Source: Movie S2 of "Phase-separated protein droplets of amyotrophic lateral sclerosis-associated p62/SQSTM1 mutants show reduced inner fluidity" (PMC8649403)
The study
P62 is an adaptor protein in selective autophagy that also binds KEAP1, a regulator of the oxidative stress response. It gathers into bodies in the cell together with ubiquitinated proteins. The authors compare wild-type p62 with missense mutants, several linked to ALS, frontotemporal degeneration or Paget's disease of bone, located in or near its LC3- and KEAP1-binding regions.

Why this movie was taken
It is one of ten matching time-lapse movies (wild type and nine mutants). This one shows the D336N mutant. According to the text, GFP-tagged p62 was expressed in p62-deficient Huh-1 cells (human liver cancer line) by doxycycline treatment for 48 h. Single panel, greyscale; the white signal is GFP-p62 D336N, and no other marker is described. No photobleaching is described for this set. The printed clock runs from 0 min to 2 h 50 min; the frame interval is not stated. Scale bar 10 µm.

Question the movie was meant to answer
How do the p62-positive structures made by this mutant behave over time in living cells (position, number, size, shape), and is that behaviour liquid-like or solid-like?

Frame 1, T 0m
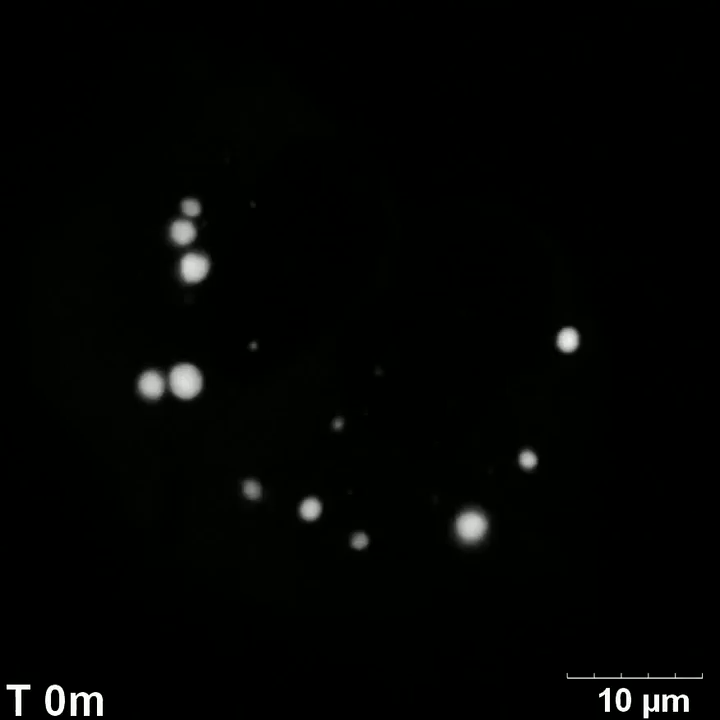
GFP-p62 D336N has gathered into discrete bodies, and it is the only p62 available because these Huh-1 cells were made p62-deficient; ordinary Huh-1 cells express p62 strongly and form such bodies themselves (PMC7782522). From other work, p62 polymerises through its PB1 domain and binds ubiquitin chains through its UBA domain, so filaments and chains crosslink into condensates. These bodies recruit KEAP1, freeing NRF2 to drive antioxidant genes, and LC3 on forming autophagosomes binds p62 and leads to their degradation. D336 lies in the acidic stretch just before the core tryptophan of the LC3-binding motif, so losing its charge could weaken LC3 binding while leaving PB1–UBA assembly intact.

After 48 h of induction, about eleven prominent bodies, roughly 1.1 to 2.5 µm across, coexist with a few much fainter specks. They lie along an arc in faintly p62-positive cytoplasm, around two large oval areas almost free of signal. These are probably two nuclei, of neighbouring cells or of one binucleate cell. Most bodies are smooth and nearly round, as surface tension would make a liquid, and strongly concentrate p62. Roundness alone cannot exclude a gel that set after forming as a drop. The neighbouring pair and the row of three offer the test: liquid bodies that touch should merge and round up, while solid ones should stay separate or stick.

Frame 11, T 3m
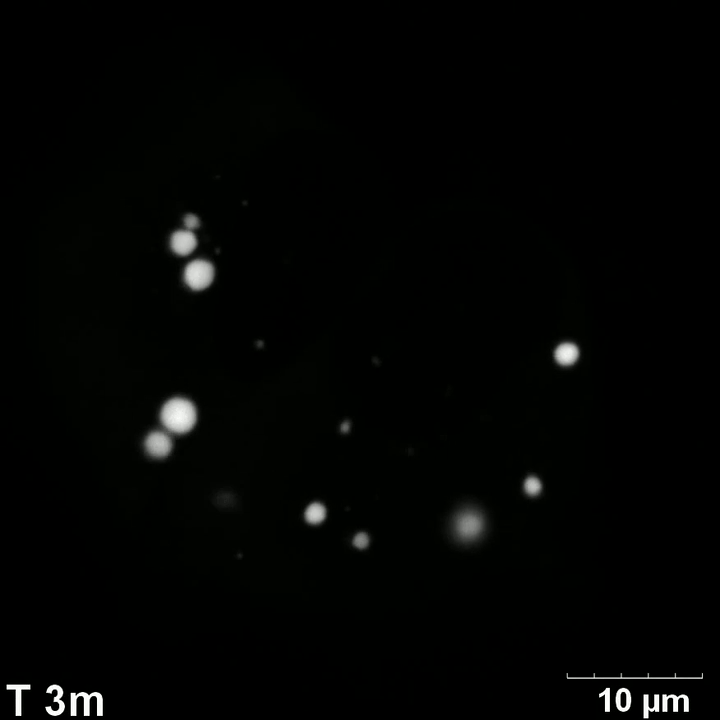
The p62 D336N bodies are being carried through the cytoplasm, but none fuse or visibly break up in these three minutes. The neighbouring pair moves farthest, about 2.5 µm for the larger body and over 4 µm for the smaller. The smaller swings roughly 60° around its partner by two minutes, then turns back slightly, with their centres staying about 2.6 µm apart. Unequal shifts elsewhere argue against stage drift alone; cytoskeletal or organelle movement probably pushes the bodies along. Moving together suggests a weak tether or shared confinement.

Both partners stay round, as do the row of three, so close neighbours have not coalesced. That is not yet evidence for solidity: real contact is unproven, and a thin layer of cytoplasm or membrane could separate liquid drops. The small body below the pair fades, returns sharp, then fades again, while the large lower one blurs: both are probably leaving the focal plane, so this is no sign of dissolution or autophagic clearance.

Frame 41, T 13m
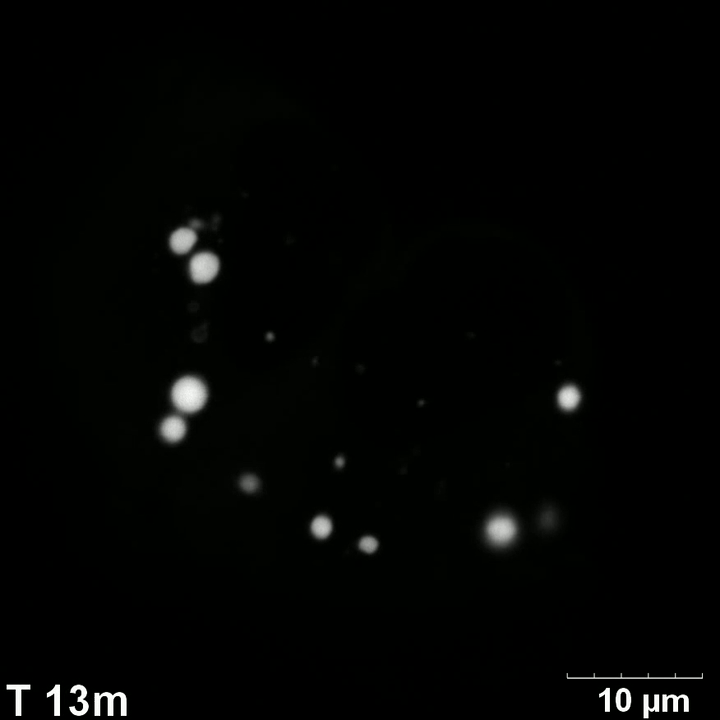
The p62 D336N bodies keep being moved around the cytoplasm and brought close together, yet none fuse in these ten minutes. Toward the far end of the arc, the small body closes from about 5.5 to 3.3 µm from the large blurred one within a minute, then stays near that distance as it fades and spreads. It has probably left the focal plane. The large one meanwhile sharpens, as does the small body below the pair, which supports the earlier view that such dimming was not clearance.

The pair still travels together, centres 2.6–2.9 µm apart, and the two larger bodies of the row of three stay side by side, now slightly off-round. Mild deformation would suit a soft, compliant material, but motion during exposure could mimic it. The row's smallest member becomes faint and irregular; defocus or shrinkage could explain this.

Faint ring-like p62 signals appear between the row and the pair. They might be p62 coating a vesicle, but without a membrane or LC3 marker they cannot be called autophagosomes.

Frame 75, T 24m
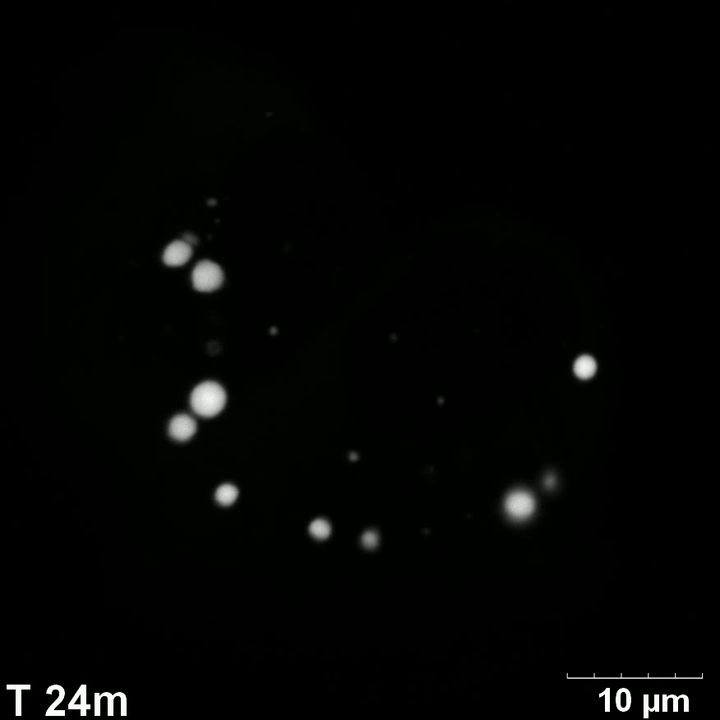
The p62 D336N bodies keep their separate identities despite prolonged proximity: none fuse or divide, and about eleven persist. The pair stays about 2.9 µm apart while turning some 15–20°; the row's two larger bodies and the couple at the far end turn the same way. The right-hand end of the arc shifts upward as parts of the left shift down, so the surrounding cytoplasm, or the whole cell, is probably turning slightly while local forces move bodies unequally.

The body below the pair nearly vanishes, then returns sharp and bright by 22–24 minutes, favouring movement through focus over degradation.

The row's larger member keeps an angular edge through several frames before becoming rounder, while its neighbour ends up oval. Motion blur is now a weaker explanation. A deformable drop pressed by organelles or slow relaxation of a gel would both fit, so non-fusion still does not establish solidity. The faint p62 ring comes and goes, its identity unresolved.

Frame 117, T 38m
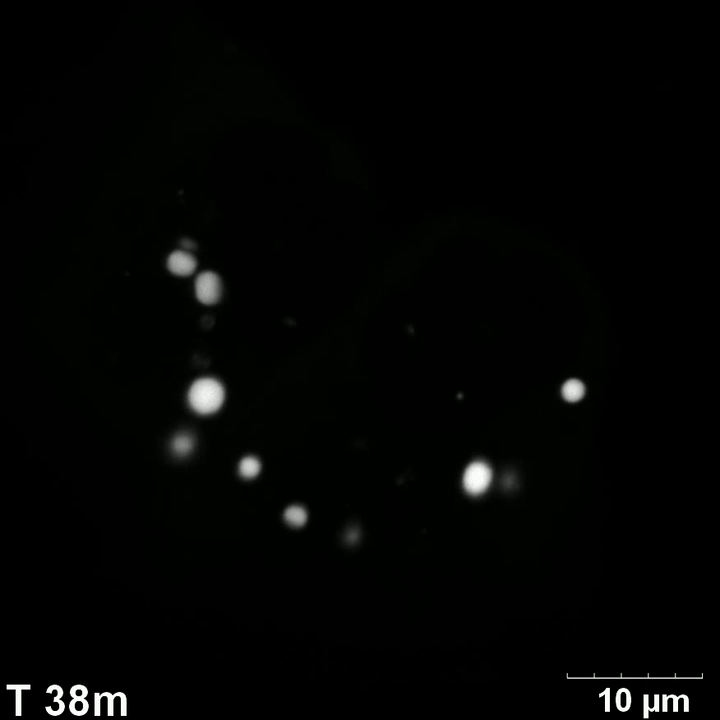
The long-standing pair of p62 D336N bodies loosens, so whatever keeps them together is slack or temporary confinement rather than a fixed bond. Their centres stay about 3 µm apart until 33 minutes, swing out to about 4.3 µm at 36 minutes, close to 3.3 µm within the next minute, and are near 4 µm again at 38 minutes. The smaller body leaves focus as it goes, with no visible p62 bridge between them. Clean separation argues against fusion having begun and stalled, while the repeated return still allows a loose link.

The row's larger body changes shape more clearly, from nearly round to an oval of about 1.9 × 2.5 µm that persists over several minutes. It dims at first, so tilting of an already elongated body could contribute, but compression of a soft drop or gel is plausible. Its close neighbour still does not merge. The large far-end body also looks oval after moving about 2 µm in the last two minutes, though one frame is weak evidence.

Two faint p62 rings, about 1 µm across, become clearer at 33–36 minutes, one irregular. Vesicle coating or hollow p62 structures remain possible.

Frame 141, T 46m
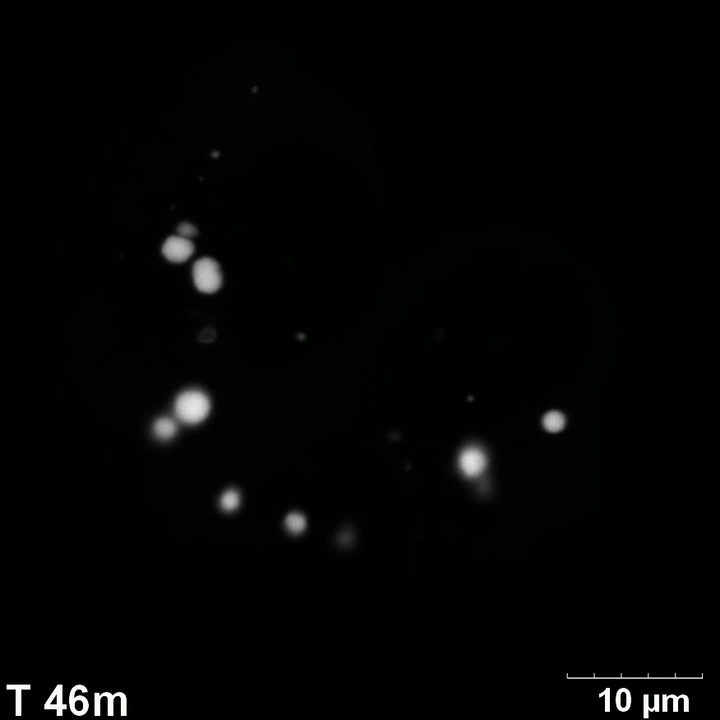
The long-standing pair of p62 D336N bodies swings apart once more and comes back. Their centres reach about 5 µm apart in one exposure at 39 minutes, are back near 3.1 µm within a minute, and settle around 2.6 µm between 43 and 46 minutes. Excursions this brief fit jostling by surrounding cytoplasm against a loose link or shared confinement by cytoskeleton or organelles. They remain distinct, but the smaller is out of focus for most of this time, so physical contact is still unproven.

The row's two larger bodies keep their oval shapes for all eight minutes, which makes motion blur unlikely and suggests sustained squeezing or slow relaxation. Their small companion brightens and sharpens, favouring earlier defocus over shrinkage. The large far-end body becomes rounder, as a soft drop might, though it also blurs, while its faint neighbour swings around it by about 60° without visible merging.

At least one p62 ring persists. Small foci appear beyond the row; new assembly or arrival from another focal plane could explain them.

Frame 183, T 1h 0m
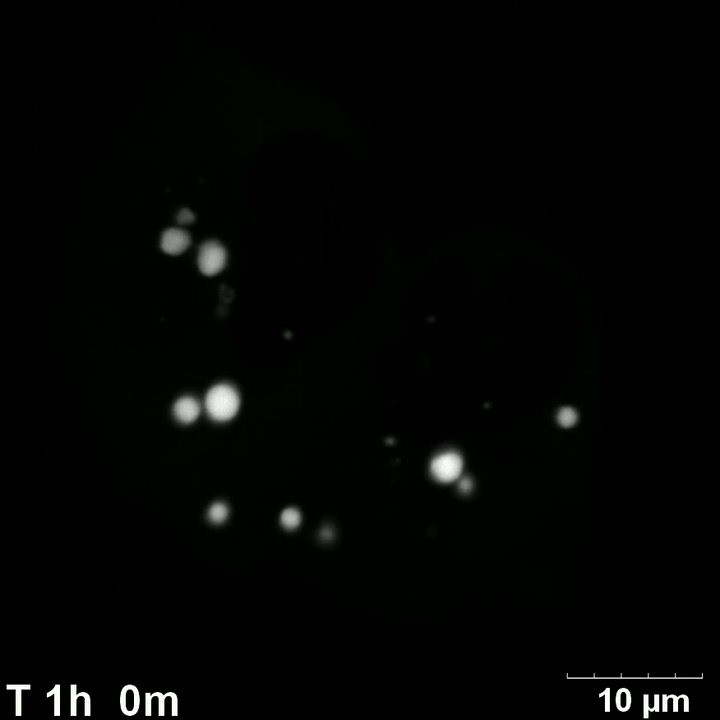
The p62 D336N bodies now come almost edge to edge while both are in focus, and still do not fuse, which is stronger evidence against rapid coalescence than earlier out-of-focus encounters. In the pair, the centres drift to about 3.5 µm, close to 2.7 µm at 55 minutes with both outlines sharp, then sit roughly 3 µm apart without a visible neck. The far-end couple behaves alike: its small member sharpens beside the large one, about 2 µm centre to centre, and remains separate. Slow-fusing gels, surface-coated drops or a thin membrane between them would all explain this.

The row loosens instead. Its small companion moves from about 1.6 to 2 µm away, no p62 strand is seen, and the freed neighbour looks rounder in the last frame. That would suit an elastic or viscous body relaxing after release, though rotation could mimic it; the other large member stays oval.

A faint p62 ring now lies just below the row. The tiny foci beyond it have mostly faded, so defocus or dispersal is as likely as lasting new assembly.

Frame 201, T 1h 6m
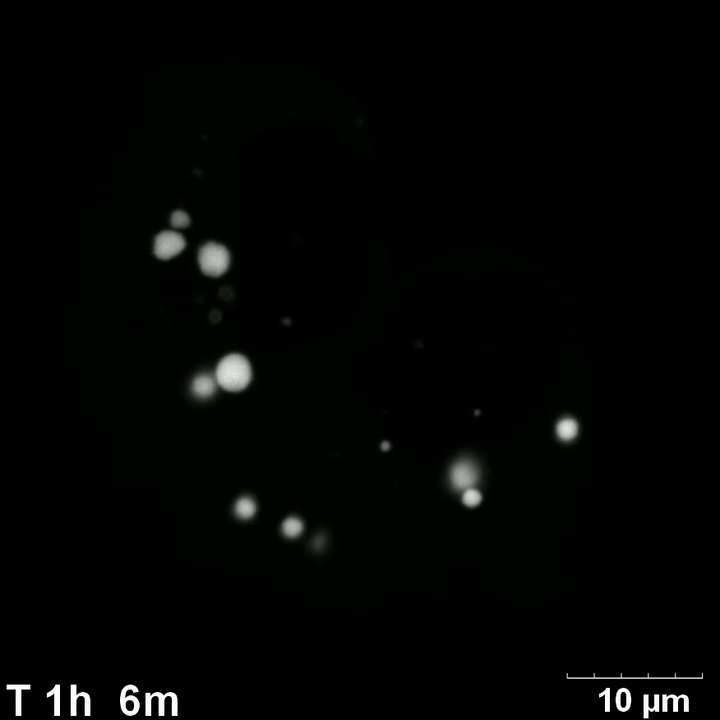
The p62 D336N bodies press closer still without fusing, so prolonged proximity does not lead to rapid coalescence. The pair drifts to about 3.2 µm between centres, closes to roughly 2.2 µm by 1 h 5 min, then sits near 2.4 µm. Their outlines briefly overlap, but the smaller is blurred, so it probably lies at another depth; the larger stays round. In the far-end couple, the small body swings about 25° around the large one, sharpening while its partner blurs. That rolling without a neck suits surfaces that adhere or are confined together but do not mix, whether gel-like or separated by a thin layer.

In the row, the gap between the large bodies widens from about 3.0 to 3.5 µm. The body next to the small companion is angular again, so my idea that it was rounding up after release is weakened; turning or renewed squeezing is as likely. The other is less elongated.

Two faint p62 rings are resolved below the row, their identity still open.

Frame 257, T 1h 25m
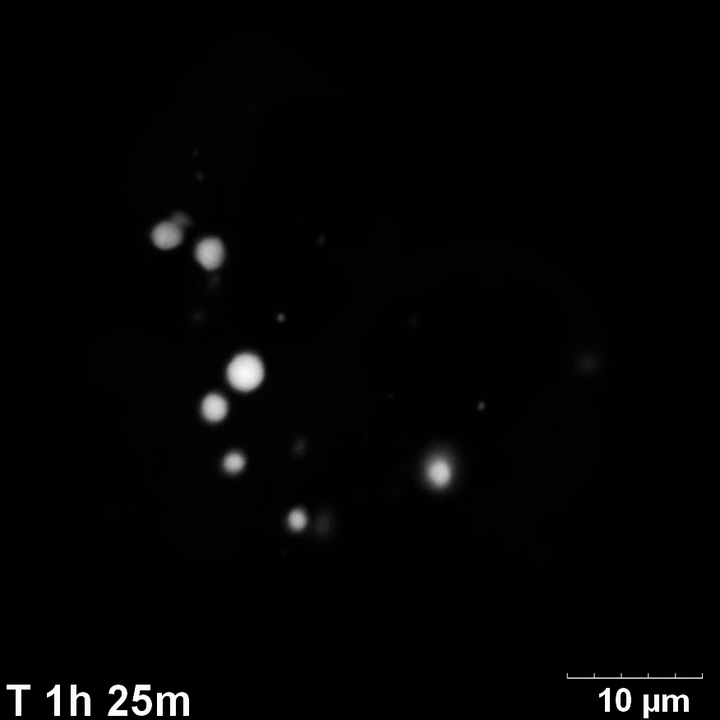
One p62 D336N couple now offers the first real candidate for fusion, but it happens out of focus. In the far-end couple, centres close from about 1.9 to 1.2 µm by 1 h 12 min. The small body becomes a shoulder on its partner at 1 h 15–1 h 17 min, and a single oval outline remains from about 1 h 20 min. Filling of the notch over several minutes is what slow coalescence looks like. Yet at 1 h 25 min a compact bright core sits in a diffuse halo, so a small body lying over a defocused large one remains possible. Reseparation would be decisive.

The row's small companion also closes on its neighbour, from about 2.1 to 1.7 µm. Their edges meet by about 1 h 21 min, but it blurs and stays visibly separate.

The long-standing pair parts to about 4.8 µm, returns to 2.3–2.4 µm at 1 h 19–1 h 22 min, then reopens to 3.4 µm. Both stay round, with no visible bridge, so these encounters leave no lasting adhesion.

The right-hand body travels about 5 µm along the arc and, after 1 h 15 min, dims and broadens. Defocus is likelier than clearance, but its return is needed to confirm that.

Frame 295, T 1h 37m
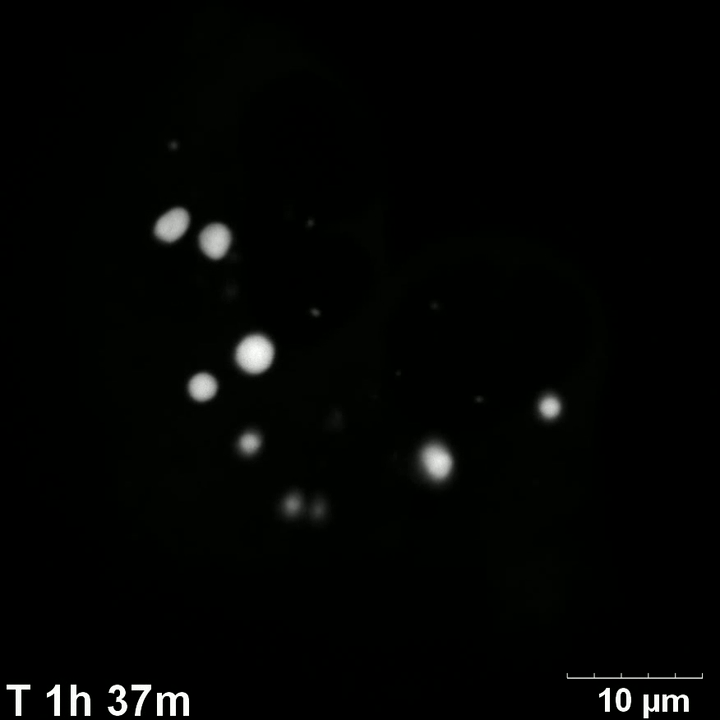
A p62 D336N body now appears to fuse with its neighbour, the strongest sign so far that the mutant can behave like a liquid, though a slow one. In the row, the small companion comes into focus against the large body by 1 h 27 min and forms a shoulder by 1 h 29 min. The notch then fills into a pear, and by 1 h 37 min one smooth oval, about 2.1 × 2.8 µm, remains. Overlap in depth is still possible, but the even signal and gradual smoothing favour coalescence. Rounding over many minutes suggests a viscous or partly gelled interior, so non-fusion elsewhere may reflect poor contact or surface barriers.

The far-end couple has not reseparated, but its bright core and halo leave fusion unresolved. The long-standing pair opens to about 7 µm by 1 h 27 min, then returns to 4–5 µm, so any link is loose. The right-hand body returns sharp and bright by 1 h 31 min, supporting defocus over clearance.

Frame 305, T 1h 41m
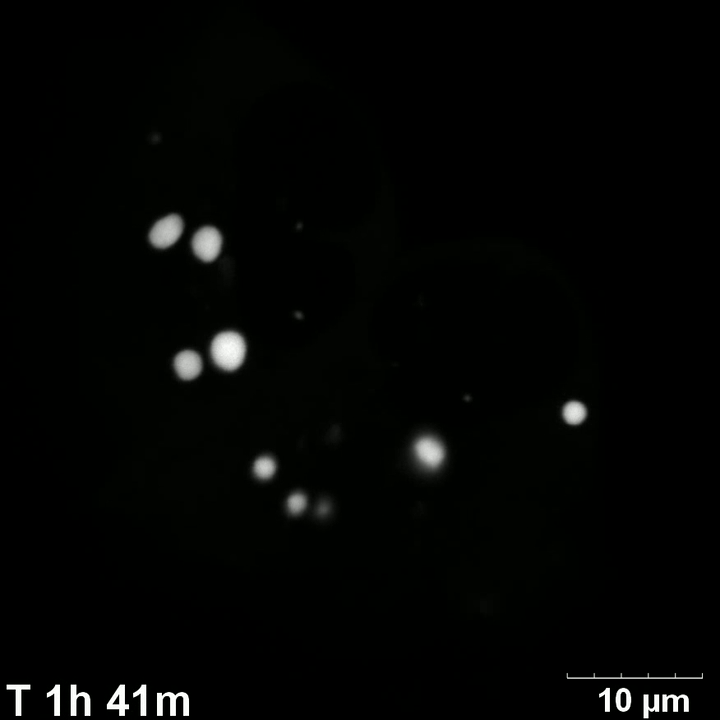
The body formed by the apparent fusion stays a single oval, with no sign of the companion separating. That supports coalescence, but its length stays about 1.4 times its width over these four minutes, so p62 D336N relaxes slowly at best: a viscous or partly gelled interior, or continued squeezing, would fit.

The long-standing pair comes back together from about 4.6 to 3.3 µm between centres, much of it within the last minute, and leaves a narrow dark gap with no neck. Its larger member is only slightly off-round, by about 10%, but its long axis lies crosswise at 1 h 39 min and upright at 1 h 41 min. A slightly flattened body turning over would do this, and so would gentle pushing on a soft one.

The far-end couple keeps its core-and-halo look, so its fusion remains unresolved. The small body below the pair moves toward two dimmer neighbours, which stay separate about 2 µm apart.

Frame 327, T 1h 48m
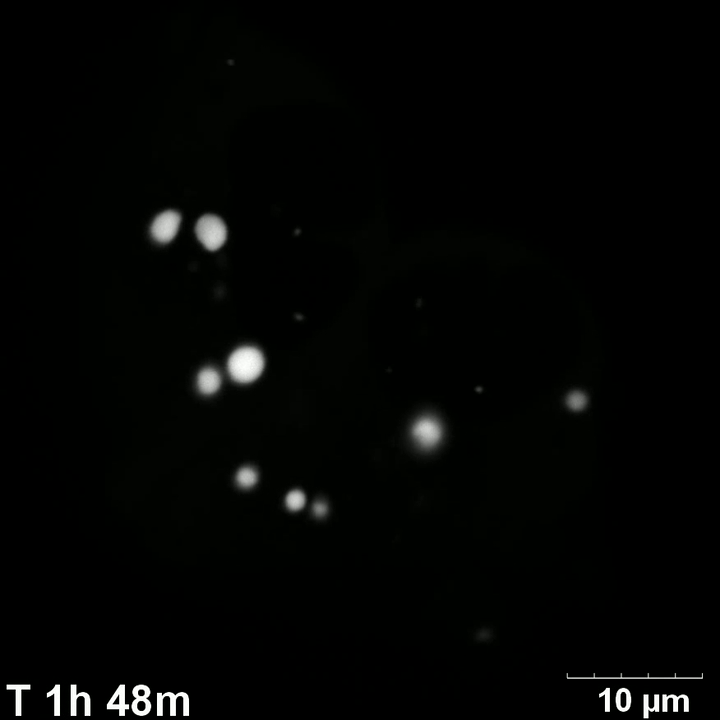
The p62 D336N bodies keep meeting without coalescing. The small body below the pair comes within about 2.4 µm of its nearest neighbour by 1 h 45 min, then leaves to nearly 4 µm. The long-standing pair opens to about 4.2 µm and returns to about 3 µm in the last minute.

The pair's larger member stays about 10% longer than wide while its long axis turns from upright to diagonal, so rotation explains its changing outline at least as well as rounding under surface tension. The row's bodies stay elongated, one egg-shaped, but the apparent fusion product shortens a little, from about 1.4 to 1.3 times its width. That would suit slow relaxation, although a tilt would shorten its outline too. Local squeezing, viscosity and ageing all remain possible reasons why bodies differ in shape.

The far-end couple's core turns lobed and notched, then more compact, so it has not visibly mixed into one uniform drop. The right-hand body dims, recovers and dims again, consistent with focus changes.

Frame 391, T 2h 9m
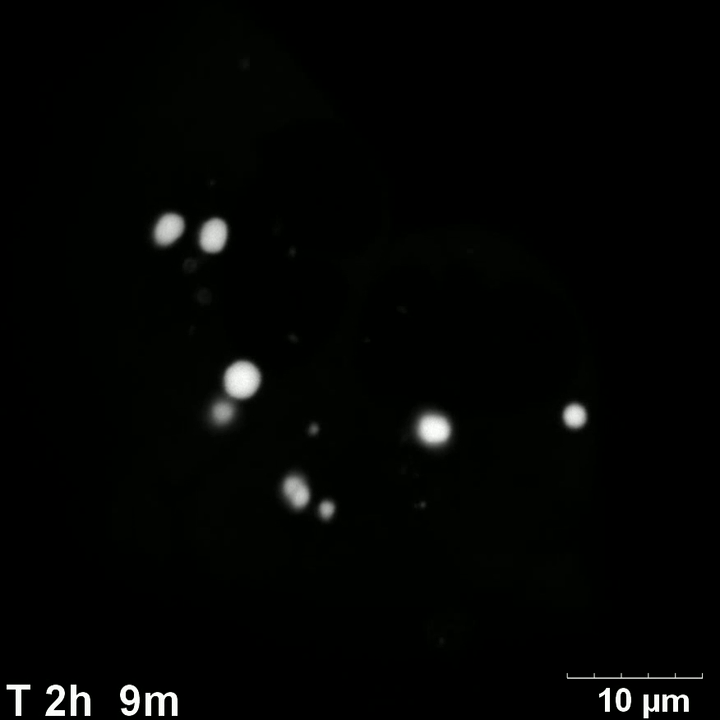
The small p62 D336N body below the pair now offers a further fusion candidate. It closes on its nearest neighbour from about 3.5 to 1.9 µm between 1 h 59 min and 2 h 2 min, then to about 1 µm by 2 h 6 min. At 2 h 9 min the two form one outline, but a faint notch and seam remain. Their partial overlap could be arrested or slow coalescence, as in a viscous gel, or stacking at different depths; smoothing into one drop would decide.

The pair's smaller body rolls about 100° around the larger by 2 h 2 min, often edge to edge with both sharp, then swings back and ends blurred without a clear neck. The row's apparent fusion product shortens to about 1.2 times its width at 1 h 52–1 h 58 min, then looks 1.3 times as long as wide by 2 h 9 min. Its width barely changes, so tilting is likely, and its relaxation is hard to judge from outline alone.

The far-end couple, never seen to reseparate, now looks bright and almost uniform, making fusion more plausible, although refocusing could contribute. The right-hand body again returns sharp. A bright focus flashes up at the cell periphery at 1 h 56 min, probably passing through focus.

